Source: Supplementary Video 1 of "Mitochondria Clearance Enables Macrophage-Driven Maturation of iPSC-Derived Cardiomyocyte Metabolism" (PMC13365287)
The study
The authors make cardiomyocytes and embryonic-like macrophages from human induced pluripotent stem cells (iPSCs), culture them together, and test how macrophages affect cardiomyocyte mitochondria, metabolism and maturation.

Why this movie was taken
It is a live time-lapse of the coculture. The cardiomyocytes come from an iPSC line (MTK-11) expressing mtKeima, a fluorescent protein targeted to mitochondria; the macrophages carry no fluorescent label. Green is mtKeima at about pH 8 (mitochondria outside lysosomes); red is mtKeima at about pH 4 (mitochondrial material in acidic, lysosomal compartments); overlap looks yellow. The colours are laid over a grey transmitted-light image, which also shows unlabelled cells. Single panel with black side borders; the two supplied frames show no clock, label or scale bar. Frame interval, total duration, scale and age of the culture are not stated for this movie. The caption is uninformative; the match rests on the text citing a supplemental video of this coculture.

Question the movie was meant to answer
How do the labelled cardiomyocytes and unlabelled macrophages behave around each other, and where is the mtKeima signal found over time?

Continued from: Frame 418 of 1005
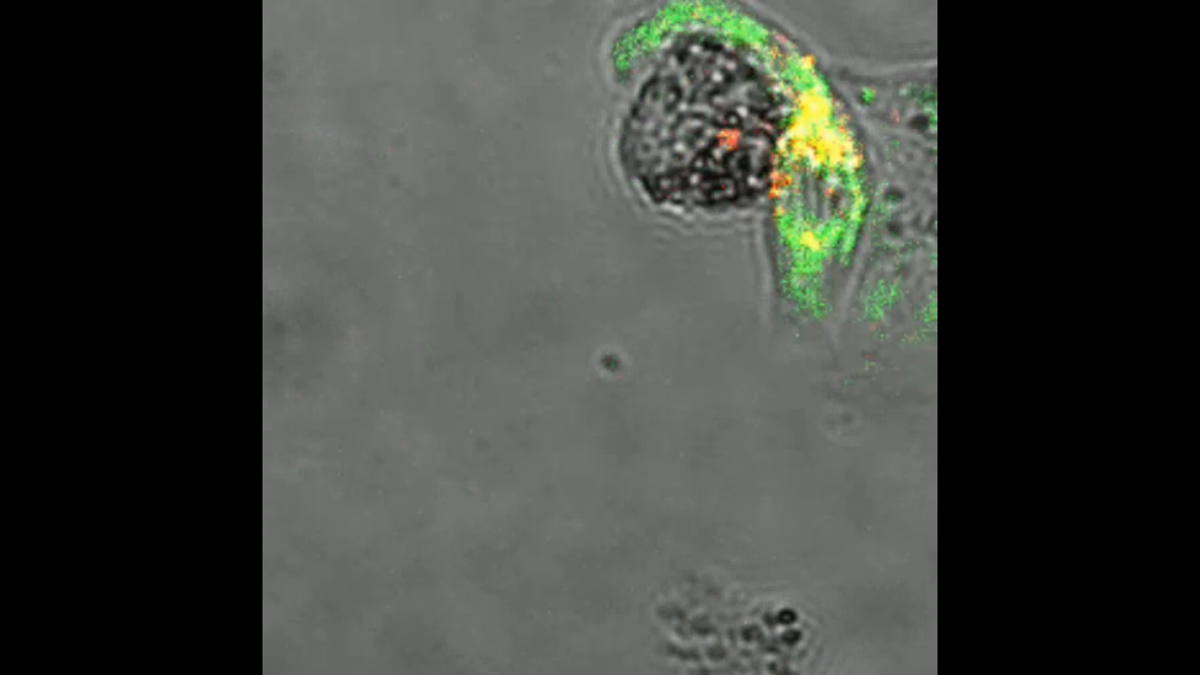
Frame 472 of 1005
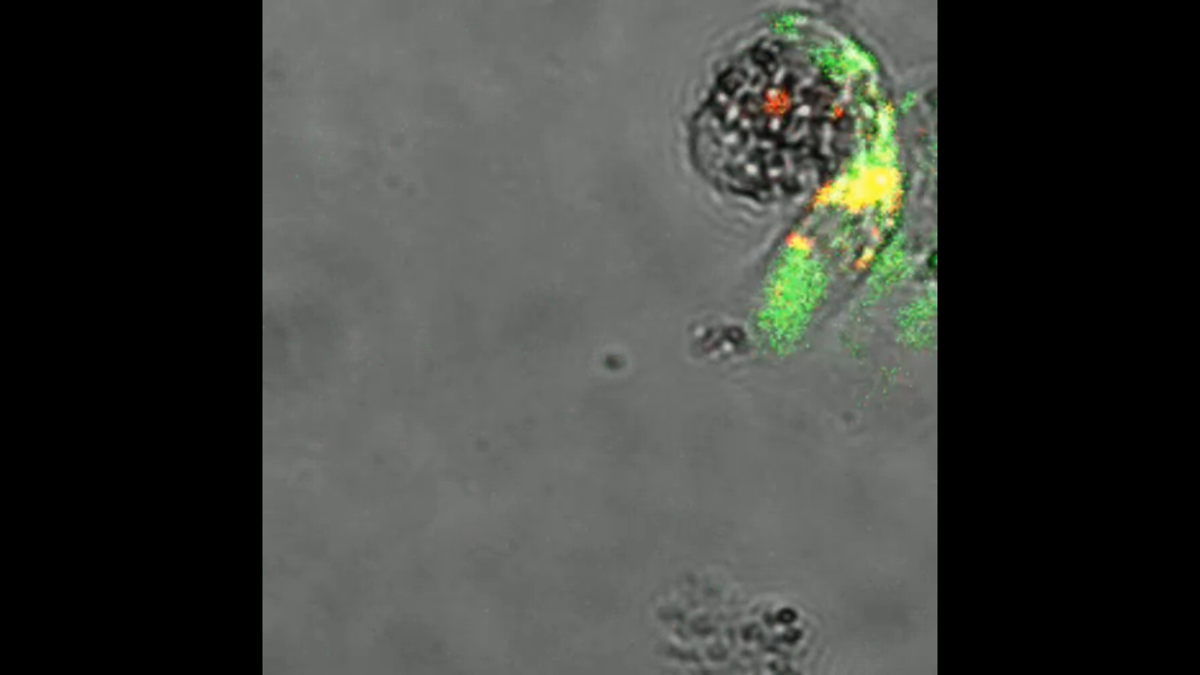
The cardiomyocyte repartitions its mitochondria as it bends and stretches around the macrophage. It pulls its hood back by mid-interval into a knob at the macrophage's shoulder, then thinly re-extends it. Neutral mtKeima fills its lower arm, while the mixed mass compacts on the other side of the probable nucleus. Mitochondria are probably being carried or pushed into the growing arm, while older, partly lysosomal material stays perinuclear.

The macrophage briefly spreads into a wedge and pushes granules among the mixed spots at the border, then rounds up again. Most of those spots stay along the cardiomyocyte's edge as it withdraws, favouring the cardiomyocyte's own mitophagy over transfer. Its main acidic cargo again travels with it, without a clear neutral signal. A second acidic spot is distinct by the end just inside its cardiomyocyte-facing edge: a candidate for new uptake, though the cells overlap there and no crossing is visible.

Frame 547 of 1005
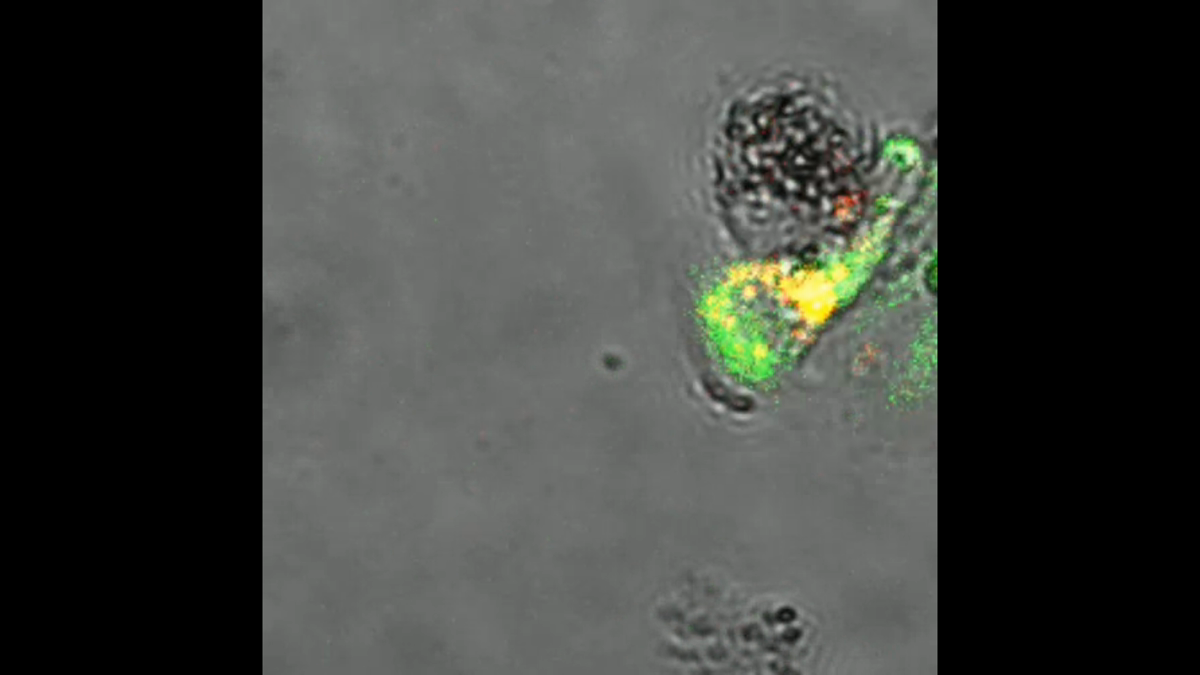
The macrophage presses into the cardiomyocyte's mixed mass, but most of the material this raises goes back. Around mid-interval, a mixed bulge rises from the mass among the macrophage's dark granules and becomes a rounded, largely acidic cluster within its outline. Over the next images that cluster spreads back onto the mass, and by the time the mass recompacts only small acidic spots remain in the macrophage. The bulge was therefore probably mostly the cardiomyocyte's own lysosomal material lifted or overlapped at the contact, although a fragment could have been left behind. The small acidic cluster near the macrophage's edge at the end cannot be assigned: it could be that fragment, or older cargo, since the long-held main spot gives way to an acidic spot at the same edge before the bulge becomes an acidic cluster.

The cardiomyocyte keeps most mixed material beside its probable nucleus, consistent with its own mitophagy. Late and quickly, its hood pulls off the macrophage into a ring-like, mitochondria-bearing knob on a thin link. The cell body broadens as the macrophage settles toward it, and neutral mitochondria and mixed spots wrap around the nuclear region, so it probably swaps one attachment for another.

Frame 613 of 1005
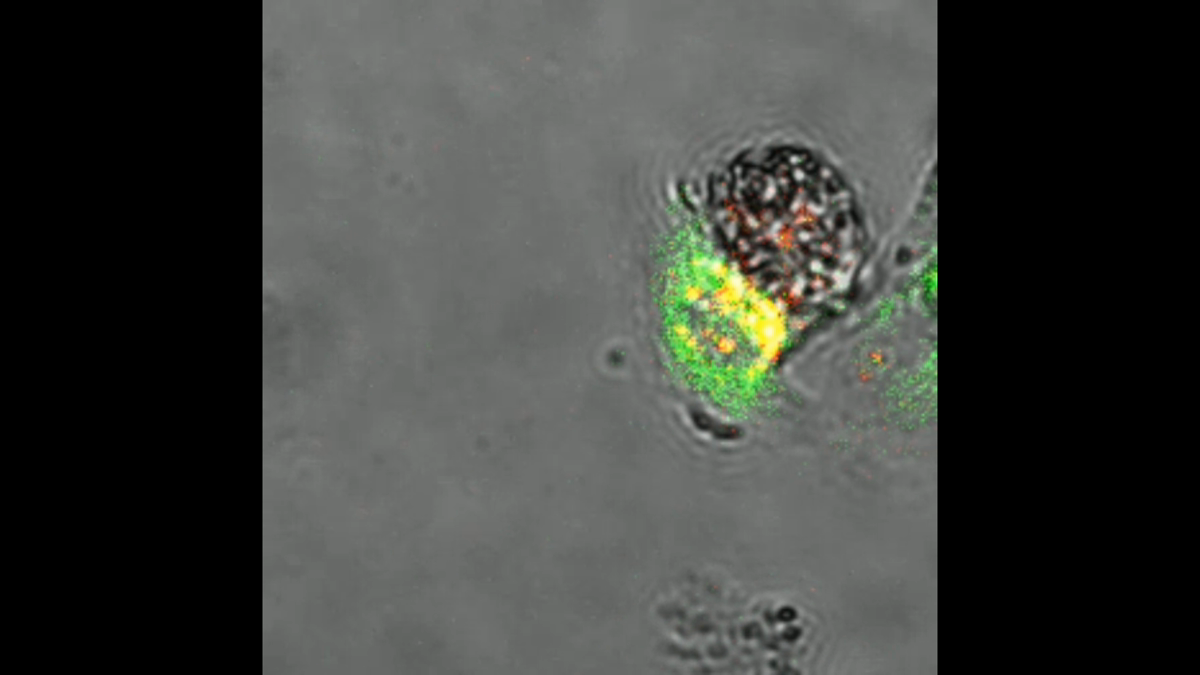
The macrophage's acidic mitochondrial load rises sharply and spreads through the cell. The acidic mtKeima cluster first divides into two groups beside the cardiomyocyte. By mid-interval a chain of acidic spots reaches across the macrophage, total acidic signal within its outline has more than doubled, and it stays high as the spots scatter among its vesicles. Breakup of the older cargo alone would not raise the total, so the macrophage has probably gained material or acidified cargo that was too faint to see. Little neutral signal and no crossing fragment are visible, and deeper vesicles coming into focus could contribute. The chain fits inward vesicle transport.

The cardiomyocyte switches which side of the macrophage it embraces. It gradually raises a neutral-mitochondria-filled lobe along the opposite flank, while the ring-like knob and labelled arm persist until they disappear quickly near the end. Retraction is likelier than engulfment of the knob, since no comparable neutral signal appears inside the macrophage. The mixed mass stretches into a band along the shared border, still beside the probable nucleus, which again favours the cardiomyocyte's own mitophagy.

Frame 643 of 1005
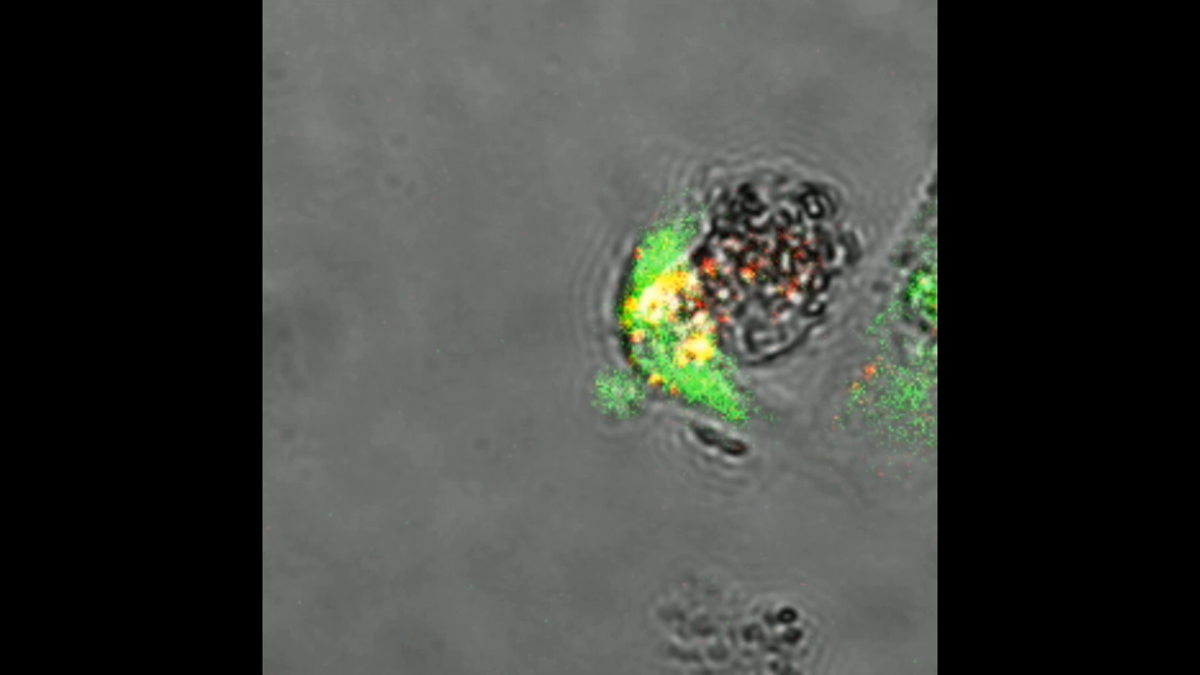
The macrophage samples both neighbours, then pushes back into the cardiomyocyte. It briefly throws a pale, ruffled sheet toward the neighbouring labelled cell, rounds up, and spreads again from its lower side. These fast, probably actin-driven changes suit a probing phagocyte. Its acidic mtKeima spots gather centrally, then scatter, yet stay among its vesicles with little neutral signal throughout, which further supports cargo held in lysosomes.

The cardiomyocyte yields to this pressure, narrowing into a crescent as its neutral mtKeima becomes denser, probably because the cell is thicker and more compact. Its mixed band first breaks into clumps around the probable nucleus; late, dark macrophage granules and acidic spots wedge between them, obscuring that nucleus. This contact could permit new uptake, but the cells overlap and no crossing is visible.

On the side away from the macrophage, the cardiomyocyte pushes out a shoulder that rounds into a faint knob of neutral mtKeima without acidic spots. It could be shed material, but earlier patches rejoined the cell, so a thinly attached extension is likelier.

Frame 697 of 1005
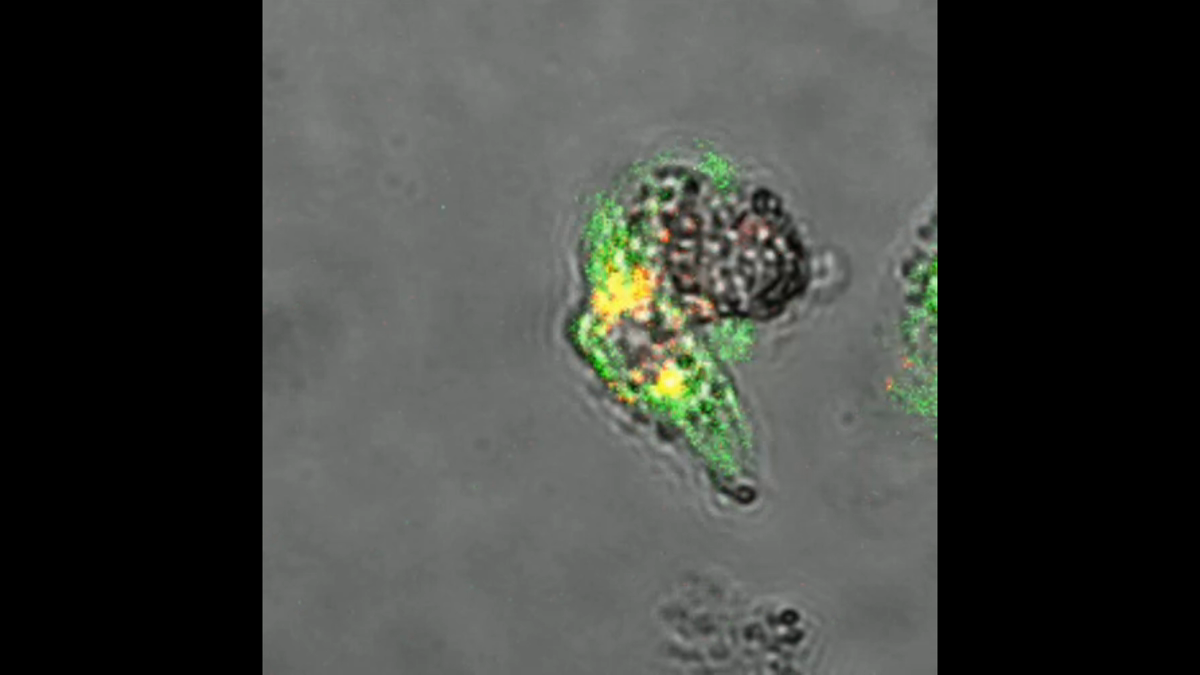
The macrophage renews its push into the cardiomyocyte, which responds by spreading and wrapping around it. Late and fairly quickly, dark granules enter the cardiomyocyte's upper lobe while neutral mtKeima extends over the macrophage's top, so the cells probably overlap deeply there; no labelled fragment visibly crosses.

The cardiomyocyte's outer knob slides along its lower edge and merges with the body by mid-interval, supporting a retracting extension over shed material. A similar knob then appears on the macrophage side, perhaps a new protrusion. As the cell lengthens, the smooth nuclear region reappears between a broad mixed mass and a compact bright cluster, which favours perinuclear mitophagy in the cardiomyocyte. By the end, neutral mtKeima is thinner and speckled with dark granules even in the lower arm, away from the main macrophage body; these could be the cardiomyocyte's own vesicles or macrophage material beneath it.

The macrophage's acidic specks stay among its vesicles but become fewer and fainter late, through dispersal, loss of focus or degradation.

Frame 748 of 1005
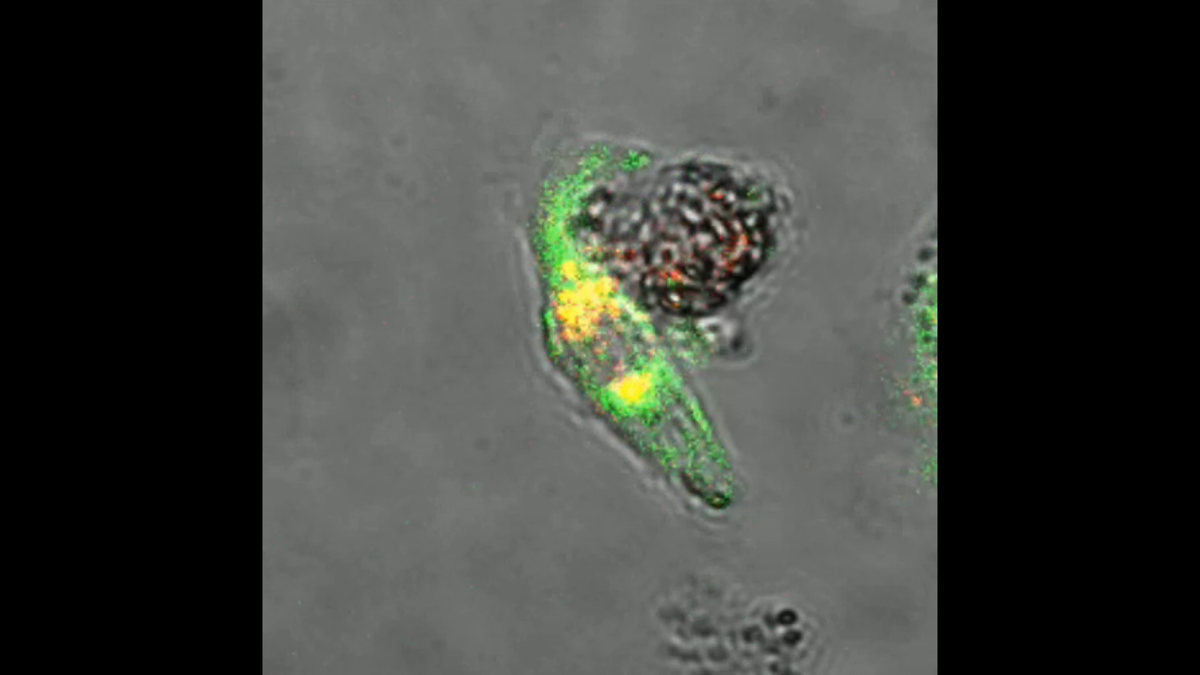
The macrophage draws back and carries its acidic mitochondrial cargo with it, giving one of the clearest separations of cargo from overlap so far. Its granules leave the cardiomyocyte's upper lobe, and late in the interval it rounds up with a cleft between it and the cardiomyocyte's body. Numerous acidic mtKeima spots remain among its vesicles, then persist as it spreads back into contact. Their return after fading makes degradation an unlikely explanation for the earlier dimming; dispersal or loss of focus fits better. The cardiomyocyte's thin hood reaches around the far flank, then quickly shortens to a curl. As it goes, neutral specks, and for one image a small neutral ring beside a mixed spot, lie inside the macrophage's far edge and then fade. They could be a captured hood tip or remnants lying over the cell, and no conversion to an acidic spot can be followed.

The cardiomyocyte keeps its mixed masses on either side of the now-smooth nuclear region, further supporting its own perinuclear mitophagy. Its neutral knob on the macrophage side persists, fainter by the end, and shows no acidic signal. The cell straightens into a spindle as lengthwise striations appear in its lower arm, probably cytoskeletal tension.

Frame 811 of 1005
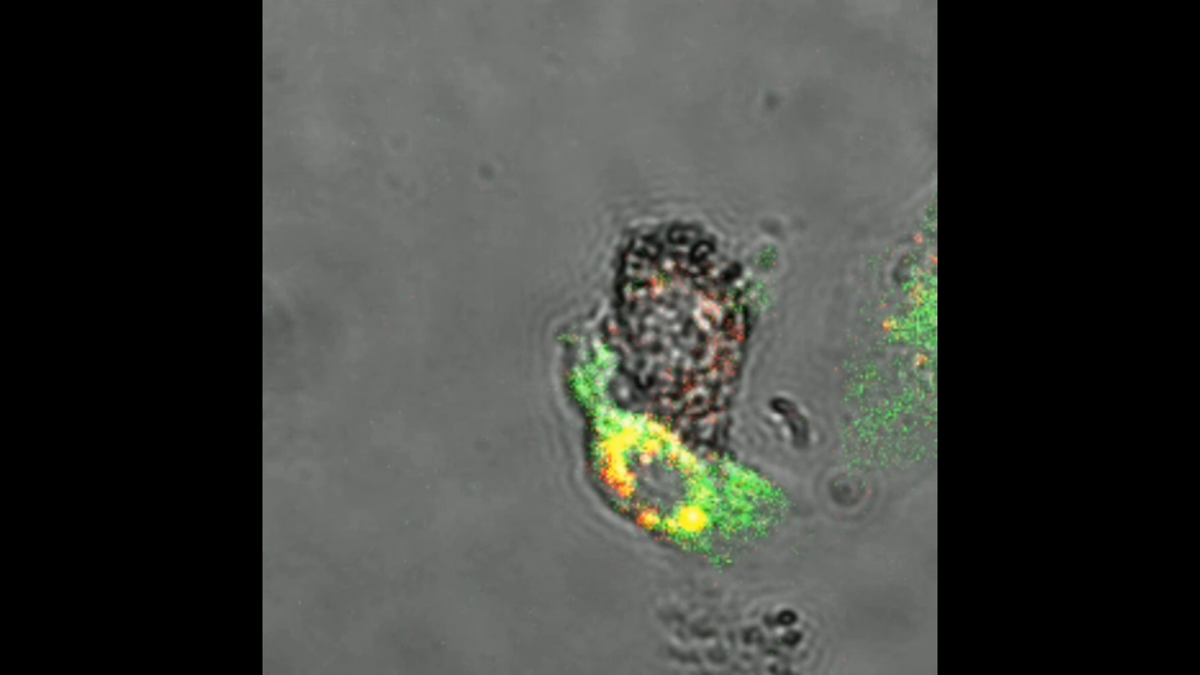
The macrophage keeps its cardiomyocyte-derived cargo through two cycles of rounding and elongation. Its scattered acidic mtKeima spots stay among its vesicles even when it rounds up late and a clear gap separates most of it from the cardiomyocyte's body, further evidence against overlap. Just before that, it pushes a granular process bearing acidic spots across the thin neck of the cardiomyocyte's hood, so that it emerges on the other side. In the next image the process is gone and the hood, until then a long straight arm, has shrunk to a short, necked knob. Pressure on the neck may have triggered this retraction, though detachment and cortical contraction alone would also explain it. The macrophage then stretches back into contact, with no visible transfer.

A neutral mtKeima speck at the far flank stays fixed as the macrophage moves away, so it is unlikely to be internal cargo. It is several times brighter than unlabelled debris elsewhere, so it may be a mitochondria-bearing remnant stuck to the substrate, though an unseen tether is possible. A second, rounder and fainter neutral patch appears beside the macrophage as the hood retracts.

As the cardiomyocyte's body shortens, its mixed masses spread around the probable nucleus. Some become more acidic on the side away from the macrophage, favouring the cardiomyocyte's own mitophagy.

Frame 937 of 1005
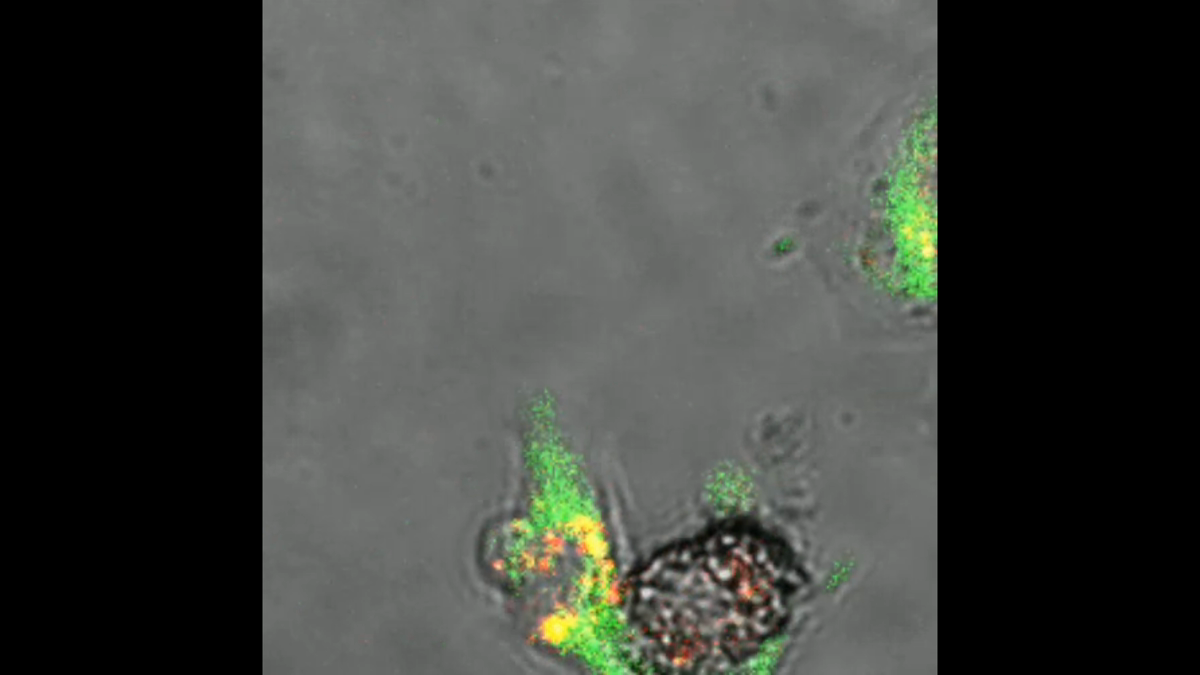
The cardiomyocyte and macrophage travel together by about two macrophage diameters, leaving a neutral mtKeima speck behind. The speck holds its place until mid-interval, then shifts toward the neighbouring labelled cell, together with a small dark body beside it, as that cell's edge draws back. It is therefore probably attached to a thin thread of the neighbour, and is weaker evidence for shed material than it first seemed. A second, rounder neutral patch instead follows the macrophage just outside its edge; it may be a shed body stuck to its surface or a hidden cardiomyocyte extension. Neither becomes clearly acidic, so digestion is not shown.

The macrophage flattens a pale part of its body toward the cardiomyocyte early, then quickly rounds up against it. Its acidic spots stay among its vesicles throughout, consistent with stored lysosomal cargo.

The cardiomyocyte's hood becomes a mitochondria-poor, bleb-like knob, which mitochondria and acidic spots enter late, while a new arm extends beside it. Its lower arm cups the macrophage, then its tip looks isolated, but the arm has partly left the field, so the link may simply be out of view. The neighbour's labelled area becomes smaller and denser, probably by contraction, although part of it also leaves the field.

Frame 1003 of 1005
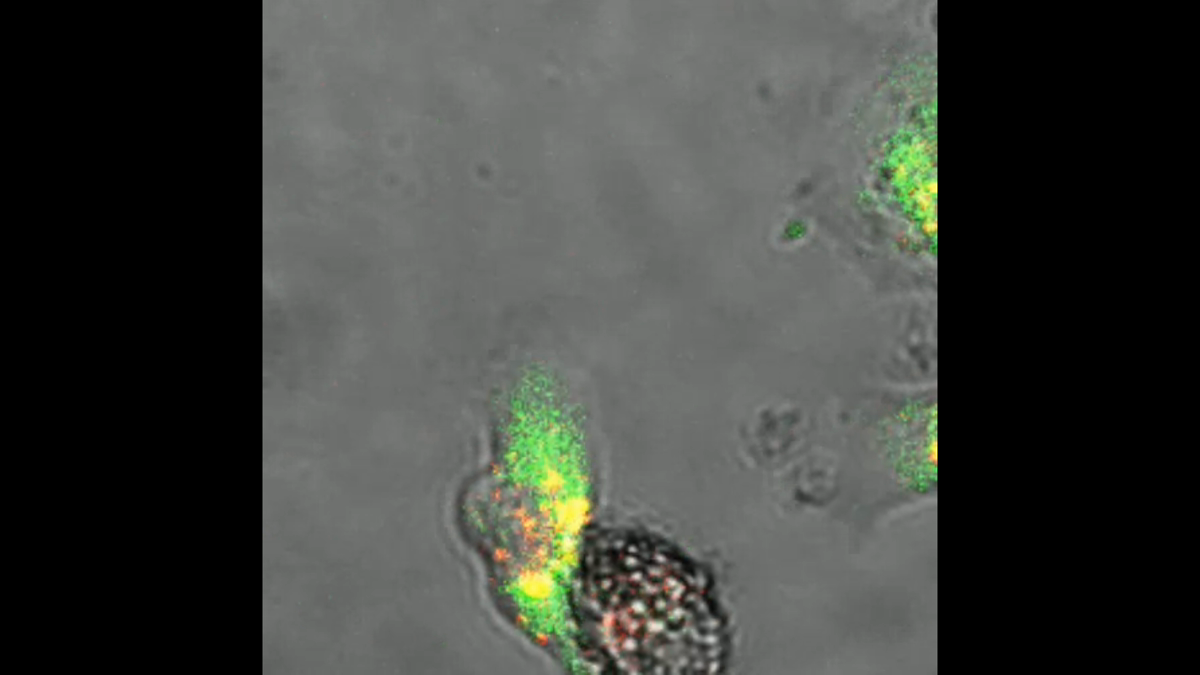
The macrophage ends the movie pressed against the cardiomyocyte, still holding acidic mitochondrial cargo. It dips partly out of view, flattens a pale region, briefly becomes angular with a ruffled corner, then rounds up against its partner. Its acidic mtKeima spots stay among its vesicles, gathering toward the cardiomyocyte-facing side. Lysosomal storage is therefore well supported, but entry was never resolved.

The neutral patch following the macrophage fades early, soon after the lower arm's labelled tip disappears, then returns for one image at the macrophage's far flank before it is lost. Because it moves with the macrophage and this region lies at the field's edge, its loss could be loss of focus, departure from view, retraction or engulfment; no matching acidification follows. The isolated speck stays neutral and keeps shifting toward the neighbour, as expected if a thin thread connects them.

The cardiomyocyte broadens its upper arm as neutral mitochondria fill it and its knob flattens. Its mixed masses remain beside the probable nucleus, consistent with its own mitophagy. Late, another labelled cell or extension enters near the neighbour.

